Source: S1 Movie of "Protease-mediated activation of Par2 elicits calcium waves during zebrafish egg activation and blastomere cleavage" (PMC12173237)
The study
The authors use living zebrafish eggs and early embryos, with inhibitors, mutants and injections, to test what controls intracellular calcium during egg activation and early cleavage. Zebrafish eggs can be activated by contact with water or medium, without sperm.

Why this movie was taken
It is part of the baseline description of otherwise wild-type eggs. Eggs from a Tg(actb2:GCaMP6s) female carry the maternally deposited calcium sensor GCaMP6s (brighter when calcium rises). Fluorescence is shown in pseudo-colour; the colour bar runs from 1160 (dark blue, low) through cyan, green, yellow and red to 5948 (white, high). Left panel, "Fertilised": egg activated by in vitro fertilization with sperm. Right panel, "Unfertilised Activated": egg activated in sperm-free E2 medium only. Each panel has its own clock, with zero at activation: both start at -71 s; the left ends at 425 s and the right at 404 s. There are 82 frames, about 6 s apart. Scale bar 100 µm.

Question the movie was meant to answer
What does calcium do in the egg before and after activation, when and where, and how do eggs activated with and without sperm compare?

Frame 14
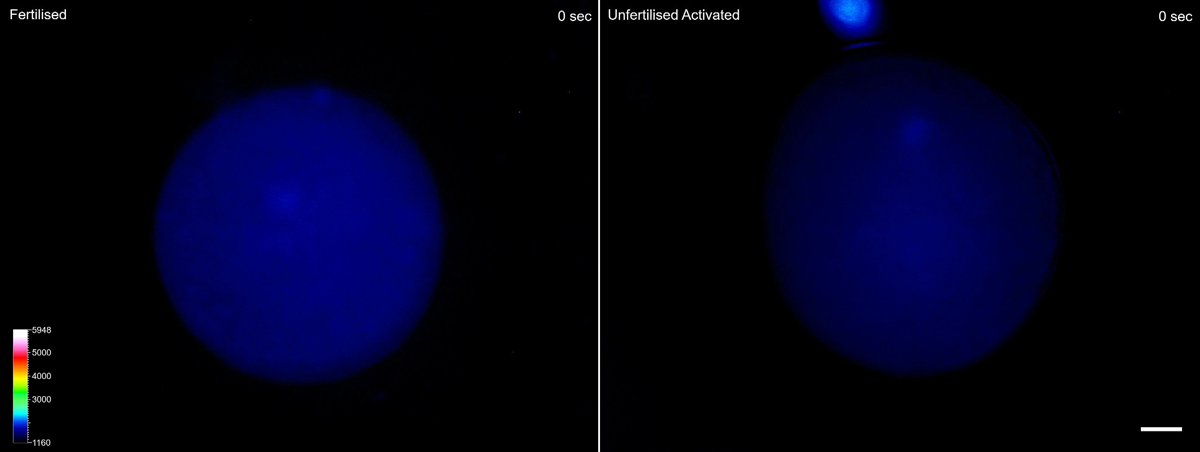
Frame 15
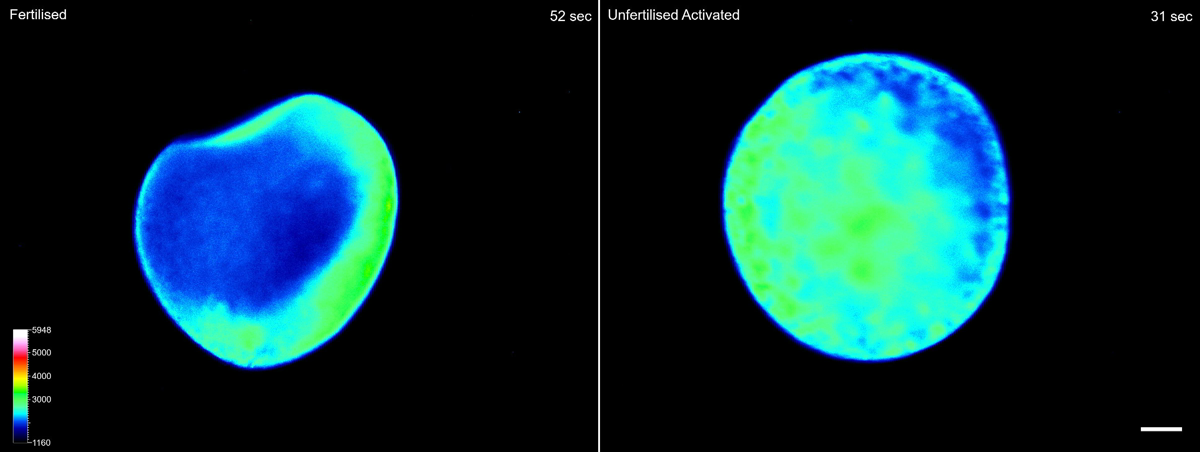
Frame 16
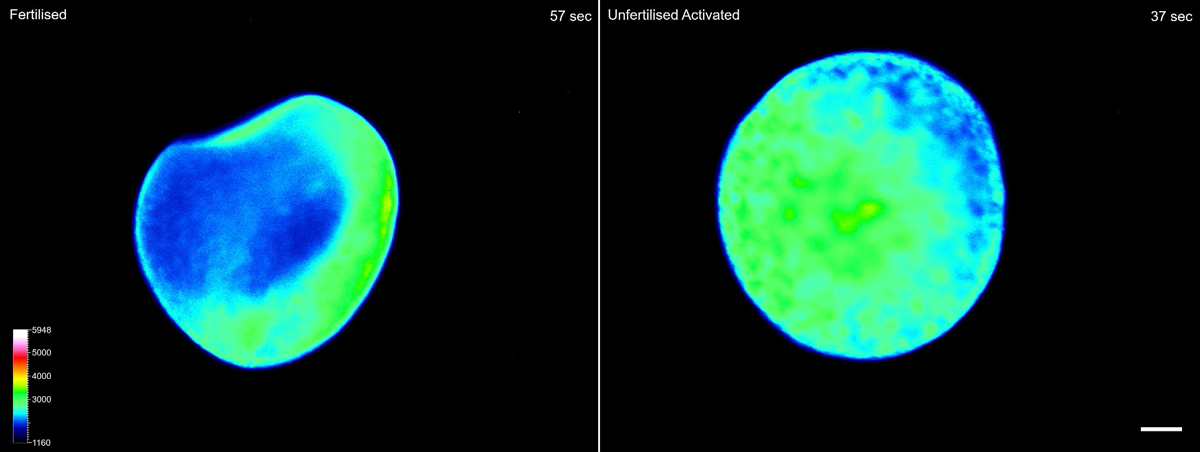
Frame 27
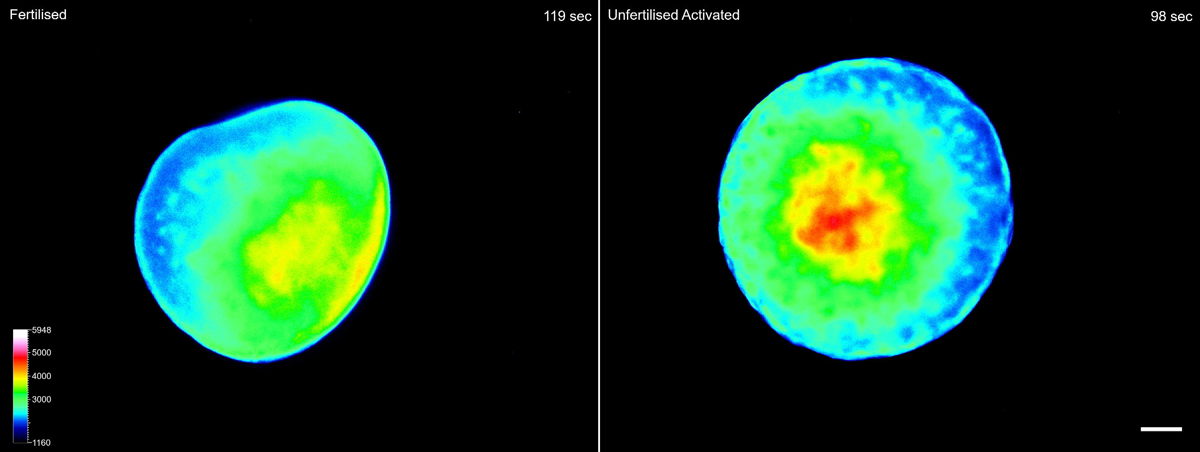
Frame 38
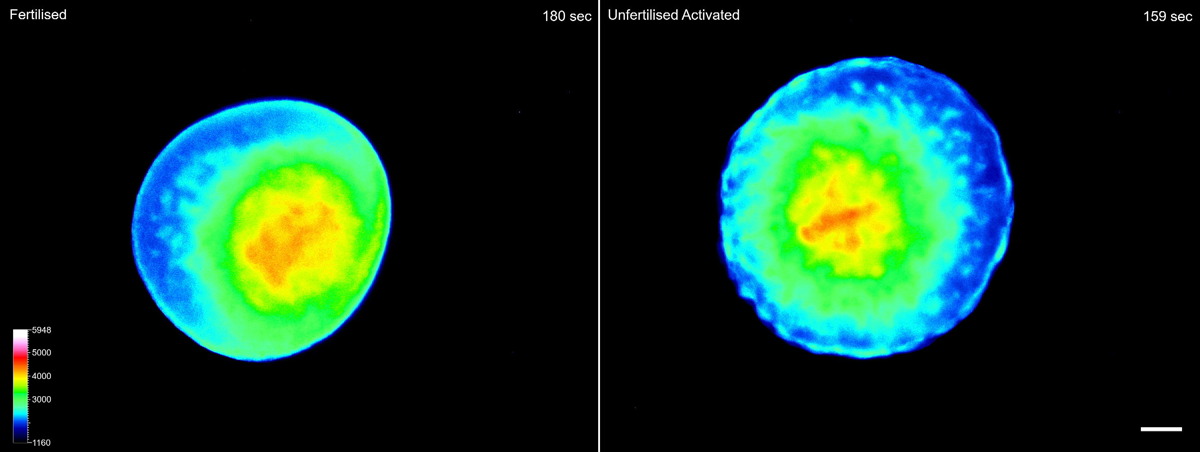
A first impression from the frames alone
The lowest-calcium patch just ahead of the front becomes part of the highest, longest-lasting domain. Frames: at 52-57 s the darkest part of the uncrossed face lies toward the high crescent, and a remnant is still low at 63 s (frame 17). By 74-85 s the same area of the egg is among the brightest parts of the face. By about 200 s it lies inside the central plateau, while the egg outline has hardly moved. Inference: if this region had simply held more sensor or thicker cytoplasm from the start, it should not have been the darkest area before the front arrived. The inversion favours late but strong local release, slow entry of the rise into deeper cytoplasm, or sensor-rich cytoplasm arriving afterwards. The notes do not describe it. Egg rotation while the indentation relaxes is the main alternative.

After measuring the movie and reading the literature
Dimmest patch of egg later becomes brightest
In one fertilised zebrafish egg, the part of the visible face that is dimmest just ahead of the calcium wave lights up within half a minute and then sits inside the brightest, longest-lasting region, but other eggs do this inconsistently and the cause is untested.

What cannot be tested comes first. The movie has no inert marker, no optical depth and a 52-s gap in which the egg changed pose. The resting level of the patch and the cause of its later brightness are therefore unknown.

When a zebrafish egg activates, calcium sweeps across it and stays high longer in some regions. In the one fertilised egg shown, the dimmest twentieth of the face ahead of the sweep stands at the 3rd percentile at 52 s, passes the 87th by 85 s and holds the 94th at 201 s. All of it lies in the later plateau, which covers 27% of the uncrossed face, so a single landing there is not rare by chance. Comparing points equally far from the egg's edge keeps the effect (10th to 88th percentile). From frame 20, 18 of 18 surface tracks starting in the patch stay in the bright domain, moving about 16 µm. Earlier frames cannot be tracked.

The description needs narrowing. The left side, not this patch, is lowest from 63 s and rises later and less. The patch is already above the pre-activation reading, and its deficit of about 230 units is small beside a rise of about 2,300.

The plain reading is that a strongly responding region had not yet been reached. An edge moves in from the crescent at about 9 µm/s, but one frame later the patch is filling from both sides, so the front is not clean. Neighbours may have been lifted by light from the active far side or by a weak early rise; nothing here shows which, and glow from the nearby crescent would work the other way. Within the uncrossed face, arrival time does not predict peak height (r = 0.12). The continued climb to about 170-200 s, after margins peak near 100 s, fits slow entry into central cytoplasm, a component already described for this egg. Cytoplasm moving in looks too slow for the first rise. Pre-existing sensor is not excluded by the dark patch itself; the resting egg's 1.2-fold variation against 2.3-fold later makes it unlikely, subject to unknown camera offset and pose.

It is not a rule. Under the depth-matched test 4 of 8 panels pass, but only two (this egg and aprotinin, S2) are clean. S6 WT, the unfertilised partner, S6 mild and benzamidine fail. S7 WT repeats it loosely, as a dark half rather than a darkest point. Strong inverse correlation occurs in 2 of 10 panels. The source paper, as read, reports whole-egg averages and does not mention it.

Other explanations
(2) Slow entry of the rise into deeper or thicker central cytoplasm, about 20% as main cause, likely a contributor to the late climb. For: first-lit margins and crescent peak at about 85-107 s, the plateau climbs to about 170-200 s. Against: about 1,400 units arrive in the first 28 s. No optical sections: untested.
(3) Sensor-rich cytoplasm arriving, about 8%. Against: median 6.6 px of motion from frame 20, most of the rise in 28 s. Later streaming could shape the plateau.
(4) Sensor or thickness difference already present, about 7%. The dark patch alone does not exclude it, because resting signal is small and stray light is uneven. Against: the resting egg varies about 1.2-fold round a mid-depth ring (above a background of about 1181) against about 2.3-fold at frame 42. Counting for it: the resting egg is already brighter at its centre (about 1.4-fold edge to centre above that background). The camera offset is unknown and the egg re-poses.
(5) Rotation or relaxation of the dent, about 5%. Against: outline area changes about 1.4% and centroid about 1 px in frames 15-20, and tracks hold from frame 20. Frames 15-17 remain untested.

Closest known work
Nearest paper opened: PMC8446563, a review (passages). Citing Sharma and Kinsey 2008, it reports two regionalised zebrafish calcium waves from animal to vegetal pole, and waves seen at the cortex or invading the central egg. Same: regional response with a central component. Left as new: only that the dimmest pre-front patch in one egg falls inside the later plateau. PMC12173237 (source, opened): same movie, no local inversion found. PMC12176225 (commentary, passages): wave reaches the antipode within 1 min, nothing local found. Lee, Webb and Miller 1999 and Sharma and Kinsey 2008 were seen only as citations and not read; either could already show it.

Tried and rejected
Rotation into place after frame 20: rejected by texture tracking; before frame 20 not settled. Backward tracking to frame 15: discarded because the front supplies the texture. Pure centre-brightness geometry: insufficient in the main egg (10th to 88th depth-matched) but enough to explain the S6 mild rise (65th overall, 32nd depth-matched). Later arrival predicting higher peak: r = 0.12, no support. Automatic S7 percentiles after about 100 s: discarded, display saturation breaks the colour inversion; isolated dips in the S7 point readings are the same fault. S7 depth-matched run failed and was not repeated.

